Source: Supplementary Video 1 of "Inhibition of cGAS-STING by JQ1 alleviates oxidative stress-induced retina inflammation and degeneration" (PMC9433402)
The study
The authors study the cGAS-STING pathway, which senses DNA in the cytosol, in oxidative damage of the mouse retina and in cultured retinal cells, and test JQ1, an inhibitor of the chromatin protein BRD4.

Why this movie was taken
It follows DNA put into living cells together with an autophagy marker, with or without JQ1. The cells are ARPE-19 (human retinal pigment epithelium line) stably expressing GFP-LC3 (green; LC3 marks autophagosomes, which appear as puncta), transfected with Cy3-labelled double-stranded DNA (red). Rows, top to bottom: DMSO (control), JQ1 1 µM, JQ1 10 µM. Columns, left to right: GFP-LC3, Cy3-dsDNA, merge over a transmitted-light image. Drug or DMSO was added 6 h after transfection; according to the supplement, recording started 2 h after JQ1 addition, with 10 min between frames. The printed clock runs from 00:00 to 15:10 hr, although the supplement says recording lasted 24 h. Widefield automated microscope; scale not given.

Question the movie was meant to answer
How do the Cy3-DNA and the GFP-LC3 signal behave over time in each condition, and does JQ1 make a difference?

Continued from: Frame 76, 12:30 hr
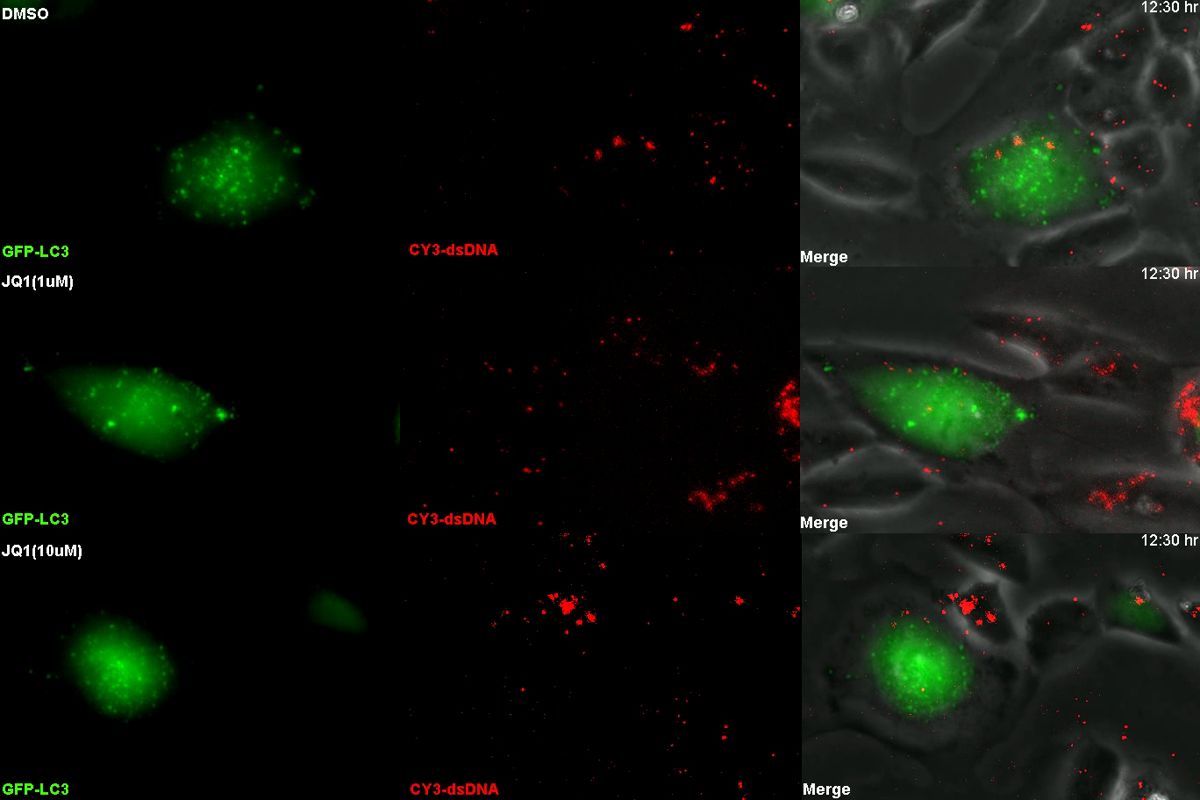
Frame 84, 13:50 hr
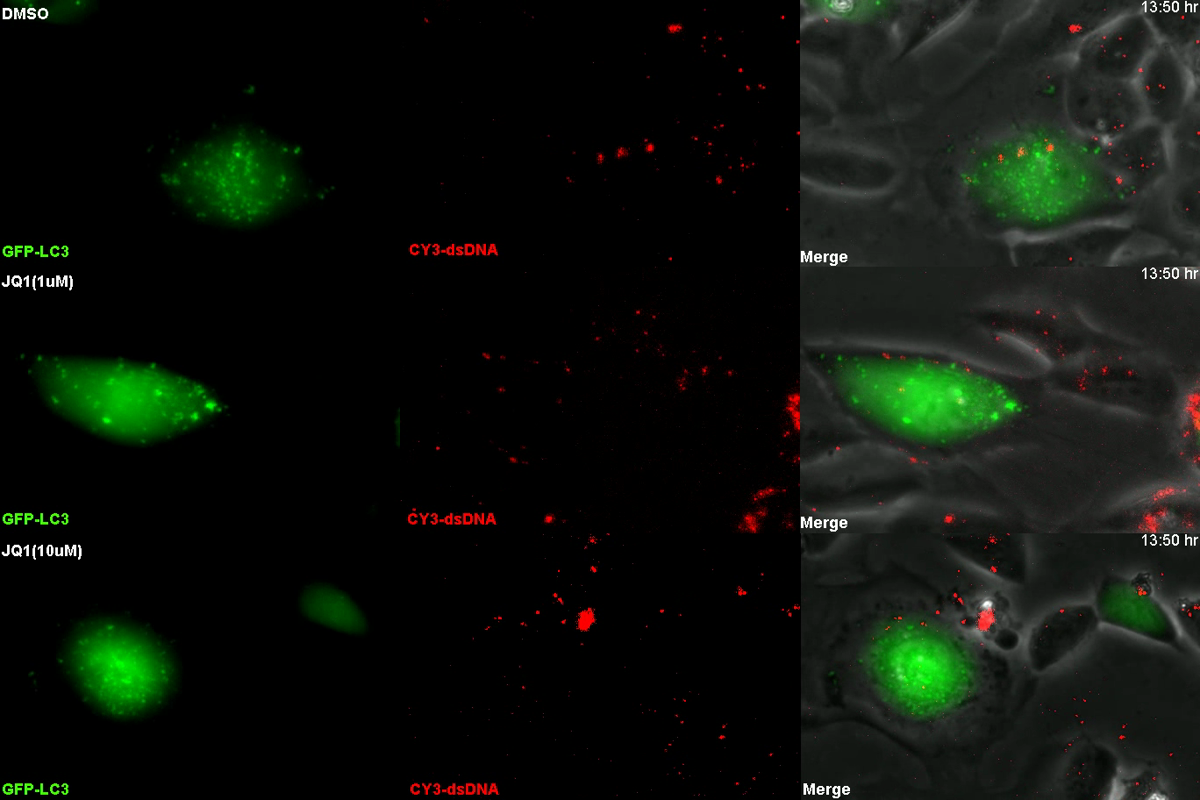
At 10 µM JQ1, the DNA-laden neighbour of the main labelled cell appears to die. It still has a normal outline at 12:40, starts to break up at its margin by 12:50, blebs all over by 13:00, then collapses into a phase-bright, shrunken body with dark blebs by 13:50. Such rapid blebbing and shrinkage suggest apoptosis, although no death marker is present. Its scattered Cy3-DNA is swept into one dense mass as the cell contracts, so this is neither autophagic packaging nor clearance. DNA overload, transfection lipid, STING signalling or JQ1 toxicity could each be responsible; one death cannot tell. The second labelled cell brightens further, with only one or two faint puncta.

At 1 µM, the cell brightens again. Near its tapered end, loose puncta seen at 13:30 condense into a second compact focus beside the persistent one by 13:50, without matching DNA. Clustering or fusion of LC3 vesicles would explain this, as would aggregation. A nearby DNA deposit moves away with its host cell rather than disappearing.

The DMSO cell's diffuse pool dims slightly further. Its three DNA clumps remain, the middle one briefly fainter, which focus could explain. GFP-LC3 over the clump that had gathered puncta returns to the level of its surroundings by about 13:20, while the clump's Cy3 persists. LC3 recruitment there was temporary and did not remove the DNA signal.

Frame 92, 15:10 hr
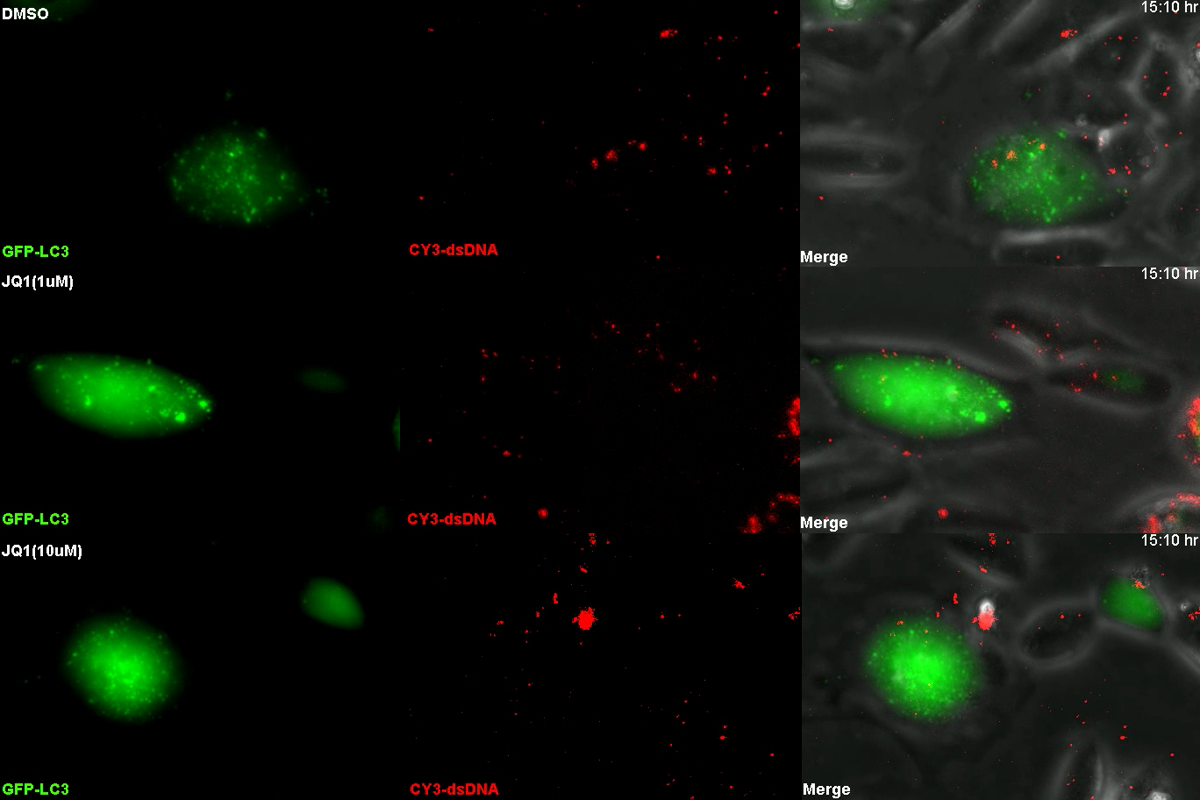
At both JQ1 doses, more cells are accumulating GFP-LC3. At 1 µM, a previously dark cell carrying Cy3-DNA gains a faint pool from about 14:00, and a third, heavily DNA-loaded cell at the field edge also becomes faintly labelled. At 10 µM the second cell brightens further. These pools are mostly diffuse, with at most one or two faint puncta, which again suggests reporter synthesis or slower turnover rather than autophagosome formation. In other cells, JQ1 reactivates latent HIV through P-TEFb (PMC4520688) and raises EGFP expression from an adenoviral vector (PMC6070498); if a similarly responsive promoter drives this transgene, that could contribute.

The main 1 µM cell draws in its ends, and its large LC3 foci persist at the tapered end without matching DNA. The dying 10 µM cell's last large bleb fades by about 14:20, leaving a compact remnant that keeps its DNA mass.

The DMSO cell dims further, to about half its 07:30 GFP-LC3 signal, but keeps its puncta and three DNA clumps; the middle clump is clear again, so its earlier fading was probably focus. By 15:10, GFP-LC3 has risen under JQ1, but these few cells demonstrate neither increased flux nor JQ1-specific DNA clearance.

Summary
Cells receiving foreign DNA can sense it through cGAS-STING or deliver it to lysosomes through autophagy, in which LC3 coats forming autophagosomes. The pathways are linked: in other cells, STING itself triggers LC3 lipidation and helps clear cytosolic DNA (PMC9417302). The DMSO cell held many LC3 puncta from 00:00. It rounded by 02:00, later spread, and lost about half its summed GFP-LC3 between about 08:00 and 15:10, while its puncta and three DNA clumps stayed.

At 1 µM JQ1, faint puncta brightened from 00:40 and condensed within their groups by 03:40. A diffuse pool appeared from about 02:20 and filled the cell by 07:00. Small puncta increased until about 10:30, then levelled off, and large foci stood at the tapered end by 15:10.

At 10 µM, the main cell brightened almost throughout, and its visible puncta increased until about 07:00. Near-dark cells gained diffuse reporter at 1 µM (about 04:10 and 14:00) and at 10 µM (from about 09:00). Cy3-DNA repeatedly scattered and regathered within moving cells. One DNA-laden 10 µM cell blebbed and collapsed between 12:40 and 13:50, probably by apoptosis.

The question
The movie answers partly. GFP-LC3 rises at both JQ1 doses while the main DMSO cell fades. Visible puncta also increase at both doses, from roughly 10 or fewer to about 70 per cell, but only to about the number the DMSO cell shows throughout (75–90). At both doses the diffuse pool grows faster, so the share of signal in puncta falls; in DMSO it rises slightly. More visible puncta may therefore partly reflect more reporter. Starting points differ and few cells are shown.

Cy3-DNA persists in every condition. LC3 touches DNA briefly at 1 µM (04:00–05:00 and 05:40–06:20) and in DMSO (06:00). The longest overlap is in DMSO, where LC3 puncta sat on one DNA clump from about 10:40 to 12:20 and then left its Cy3 in place. A 1 µM deposit still in view at 12:30 had lost about 40% of its Cy3 since 02:00, and scattered spots at 10 µM faded similarly, while the DMSO clumps lost no more than about a fifth. Bleaching, focus or dispersal could explain this, and Cy3 reports the dye, not intact DNA. Whether JQ1 speeds autophagic DNA clearance remains unanswered; the movie measures neither flux nor STING activity.

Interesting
1. Near-dark cells switch on diffuse GFP-LC3 under JQ1 (10 µM, from 09:00; 1 µM, from 04:10 and 14:00), with no comparable switch seen in DMSO, where the second labelled cell stays partly out of view. JQ1 may activate the transgene's promoter or slow LC3 turnover. I am fairly sure of the rise, unsure of the cause. Test GFP alone from the same promoter, transgene mRNA, and endogenous LC3-II with and without bafilomycin.

2. LC3 gathered on one DNA clump for over an hour and a half in the control, then left without DNA loss. It could be failed capture, LC3 on a damaged endosome, or overlap in projection. One clump makes this suggestive. Test confocal stacks with STING, galectin-3 and LAMP1, and a lipidation-deficient LC3 mutant.

3. Large LC3 foci persist for hours at 1 µM, without matching DNA. They could be stalled autophagosome clusters, damaged endosomes or aggregates. Test tandem mCherry-GFP-LC3 and p62 staining.

4. The cell that died at 10 µM was heavily DNA-loaded, and its DNA collapsed into a mass that persisted in the remnant. DNA load and JQ1 might together promote death. One death makes this weak. Test caspase reporters across DNA doses, with and without JQ1 and in STING-deficient cells.

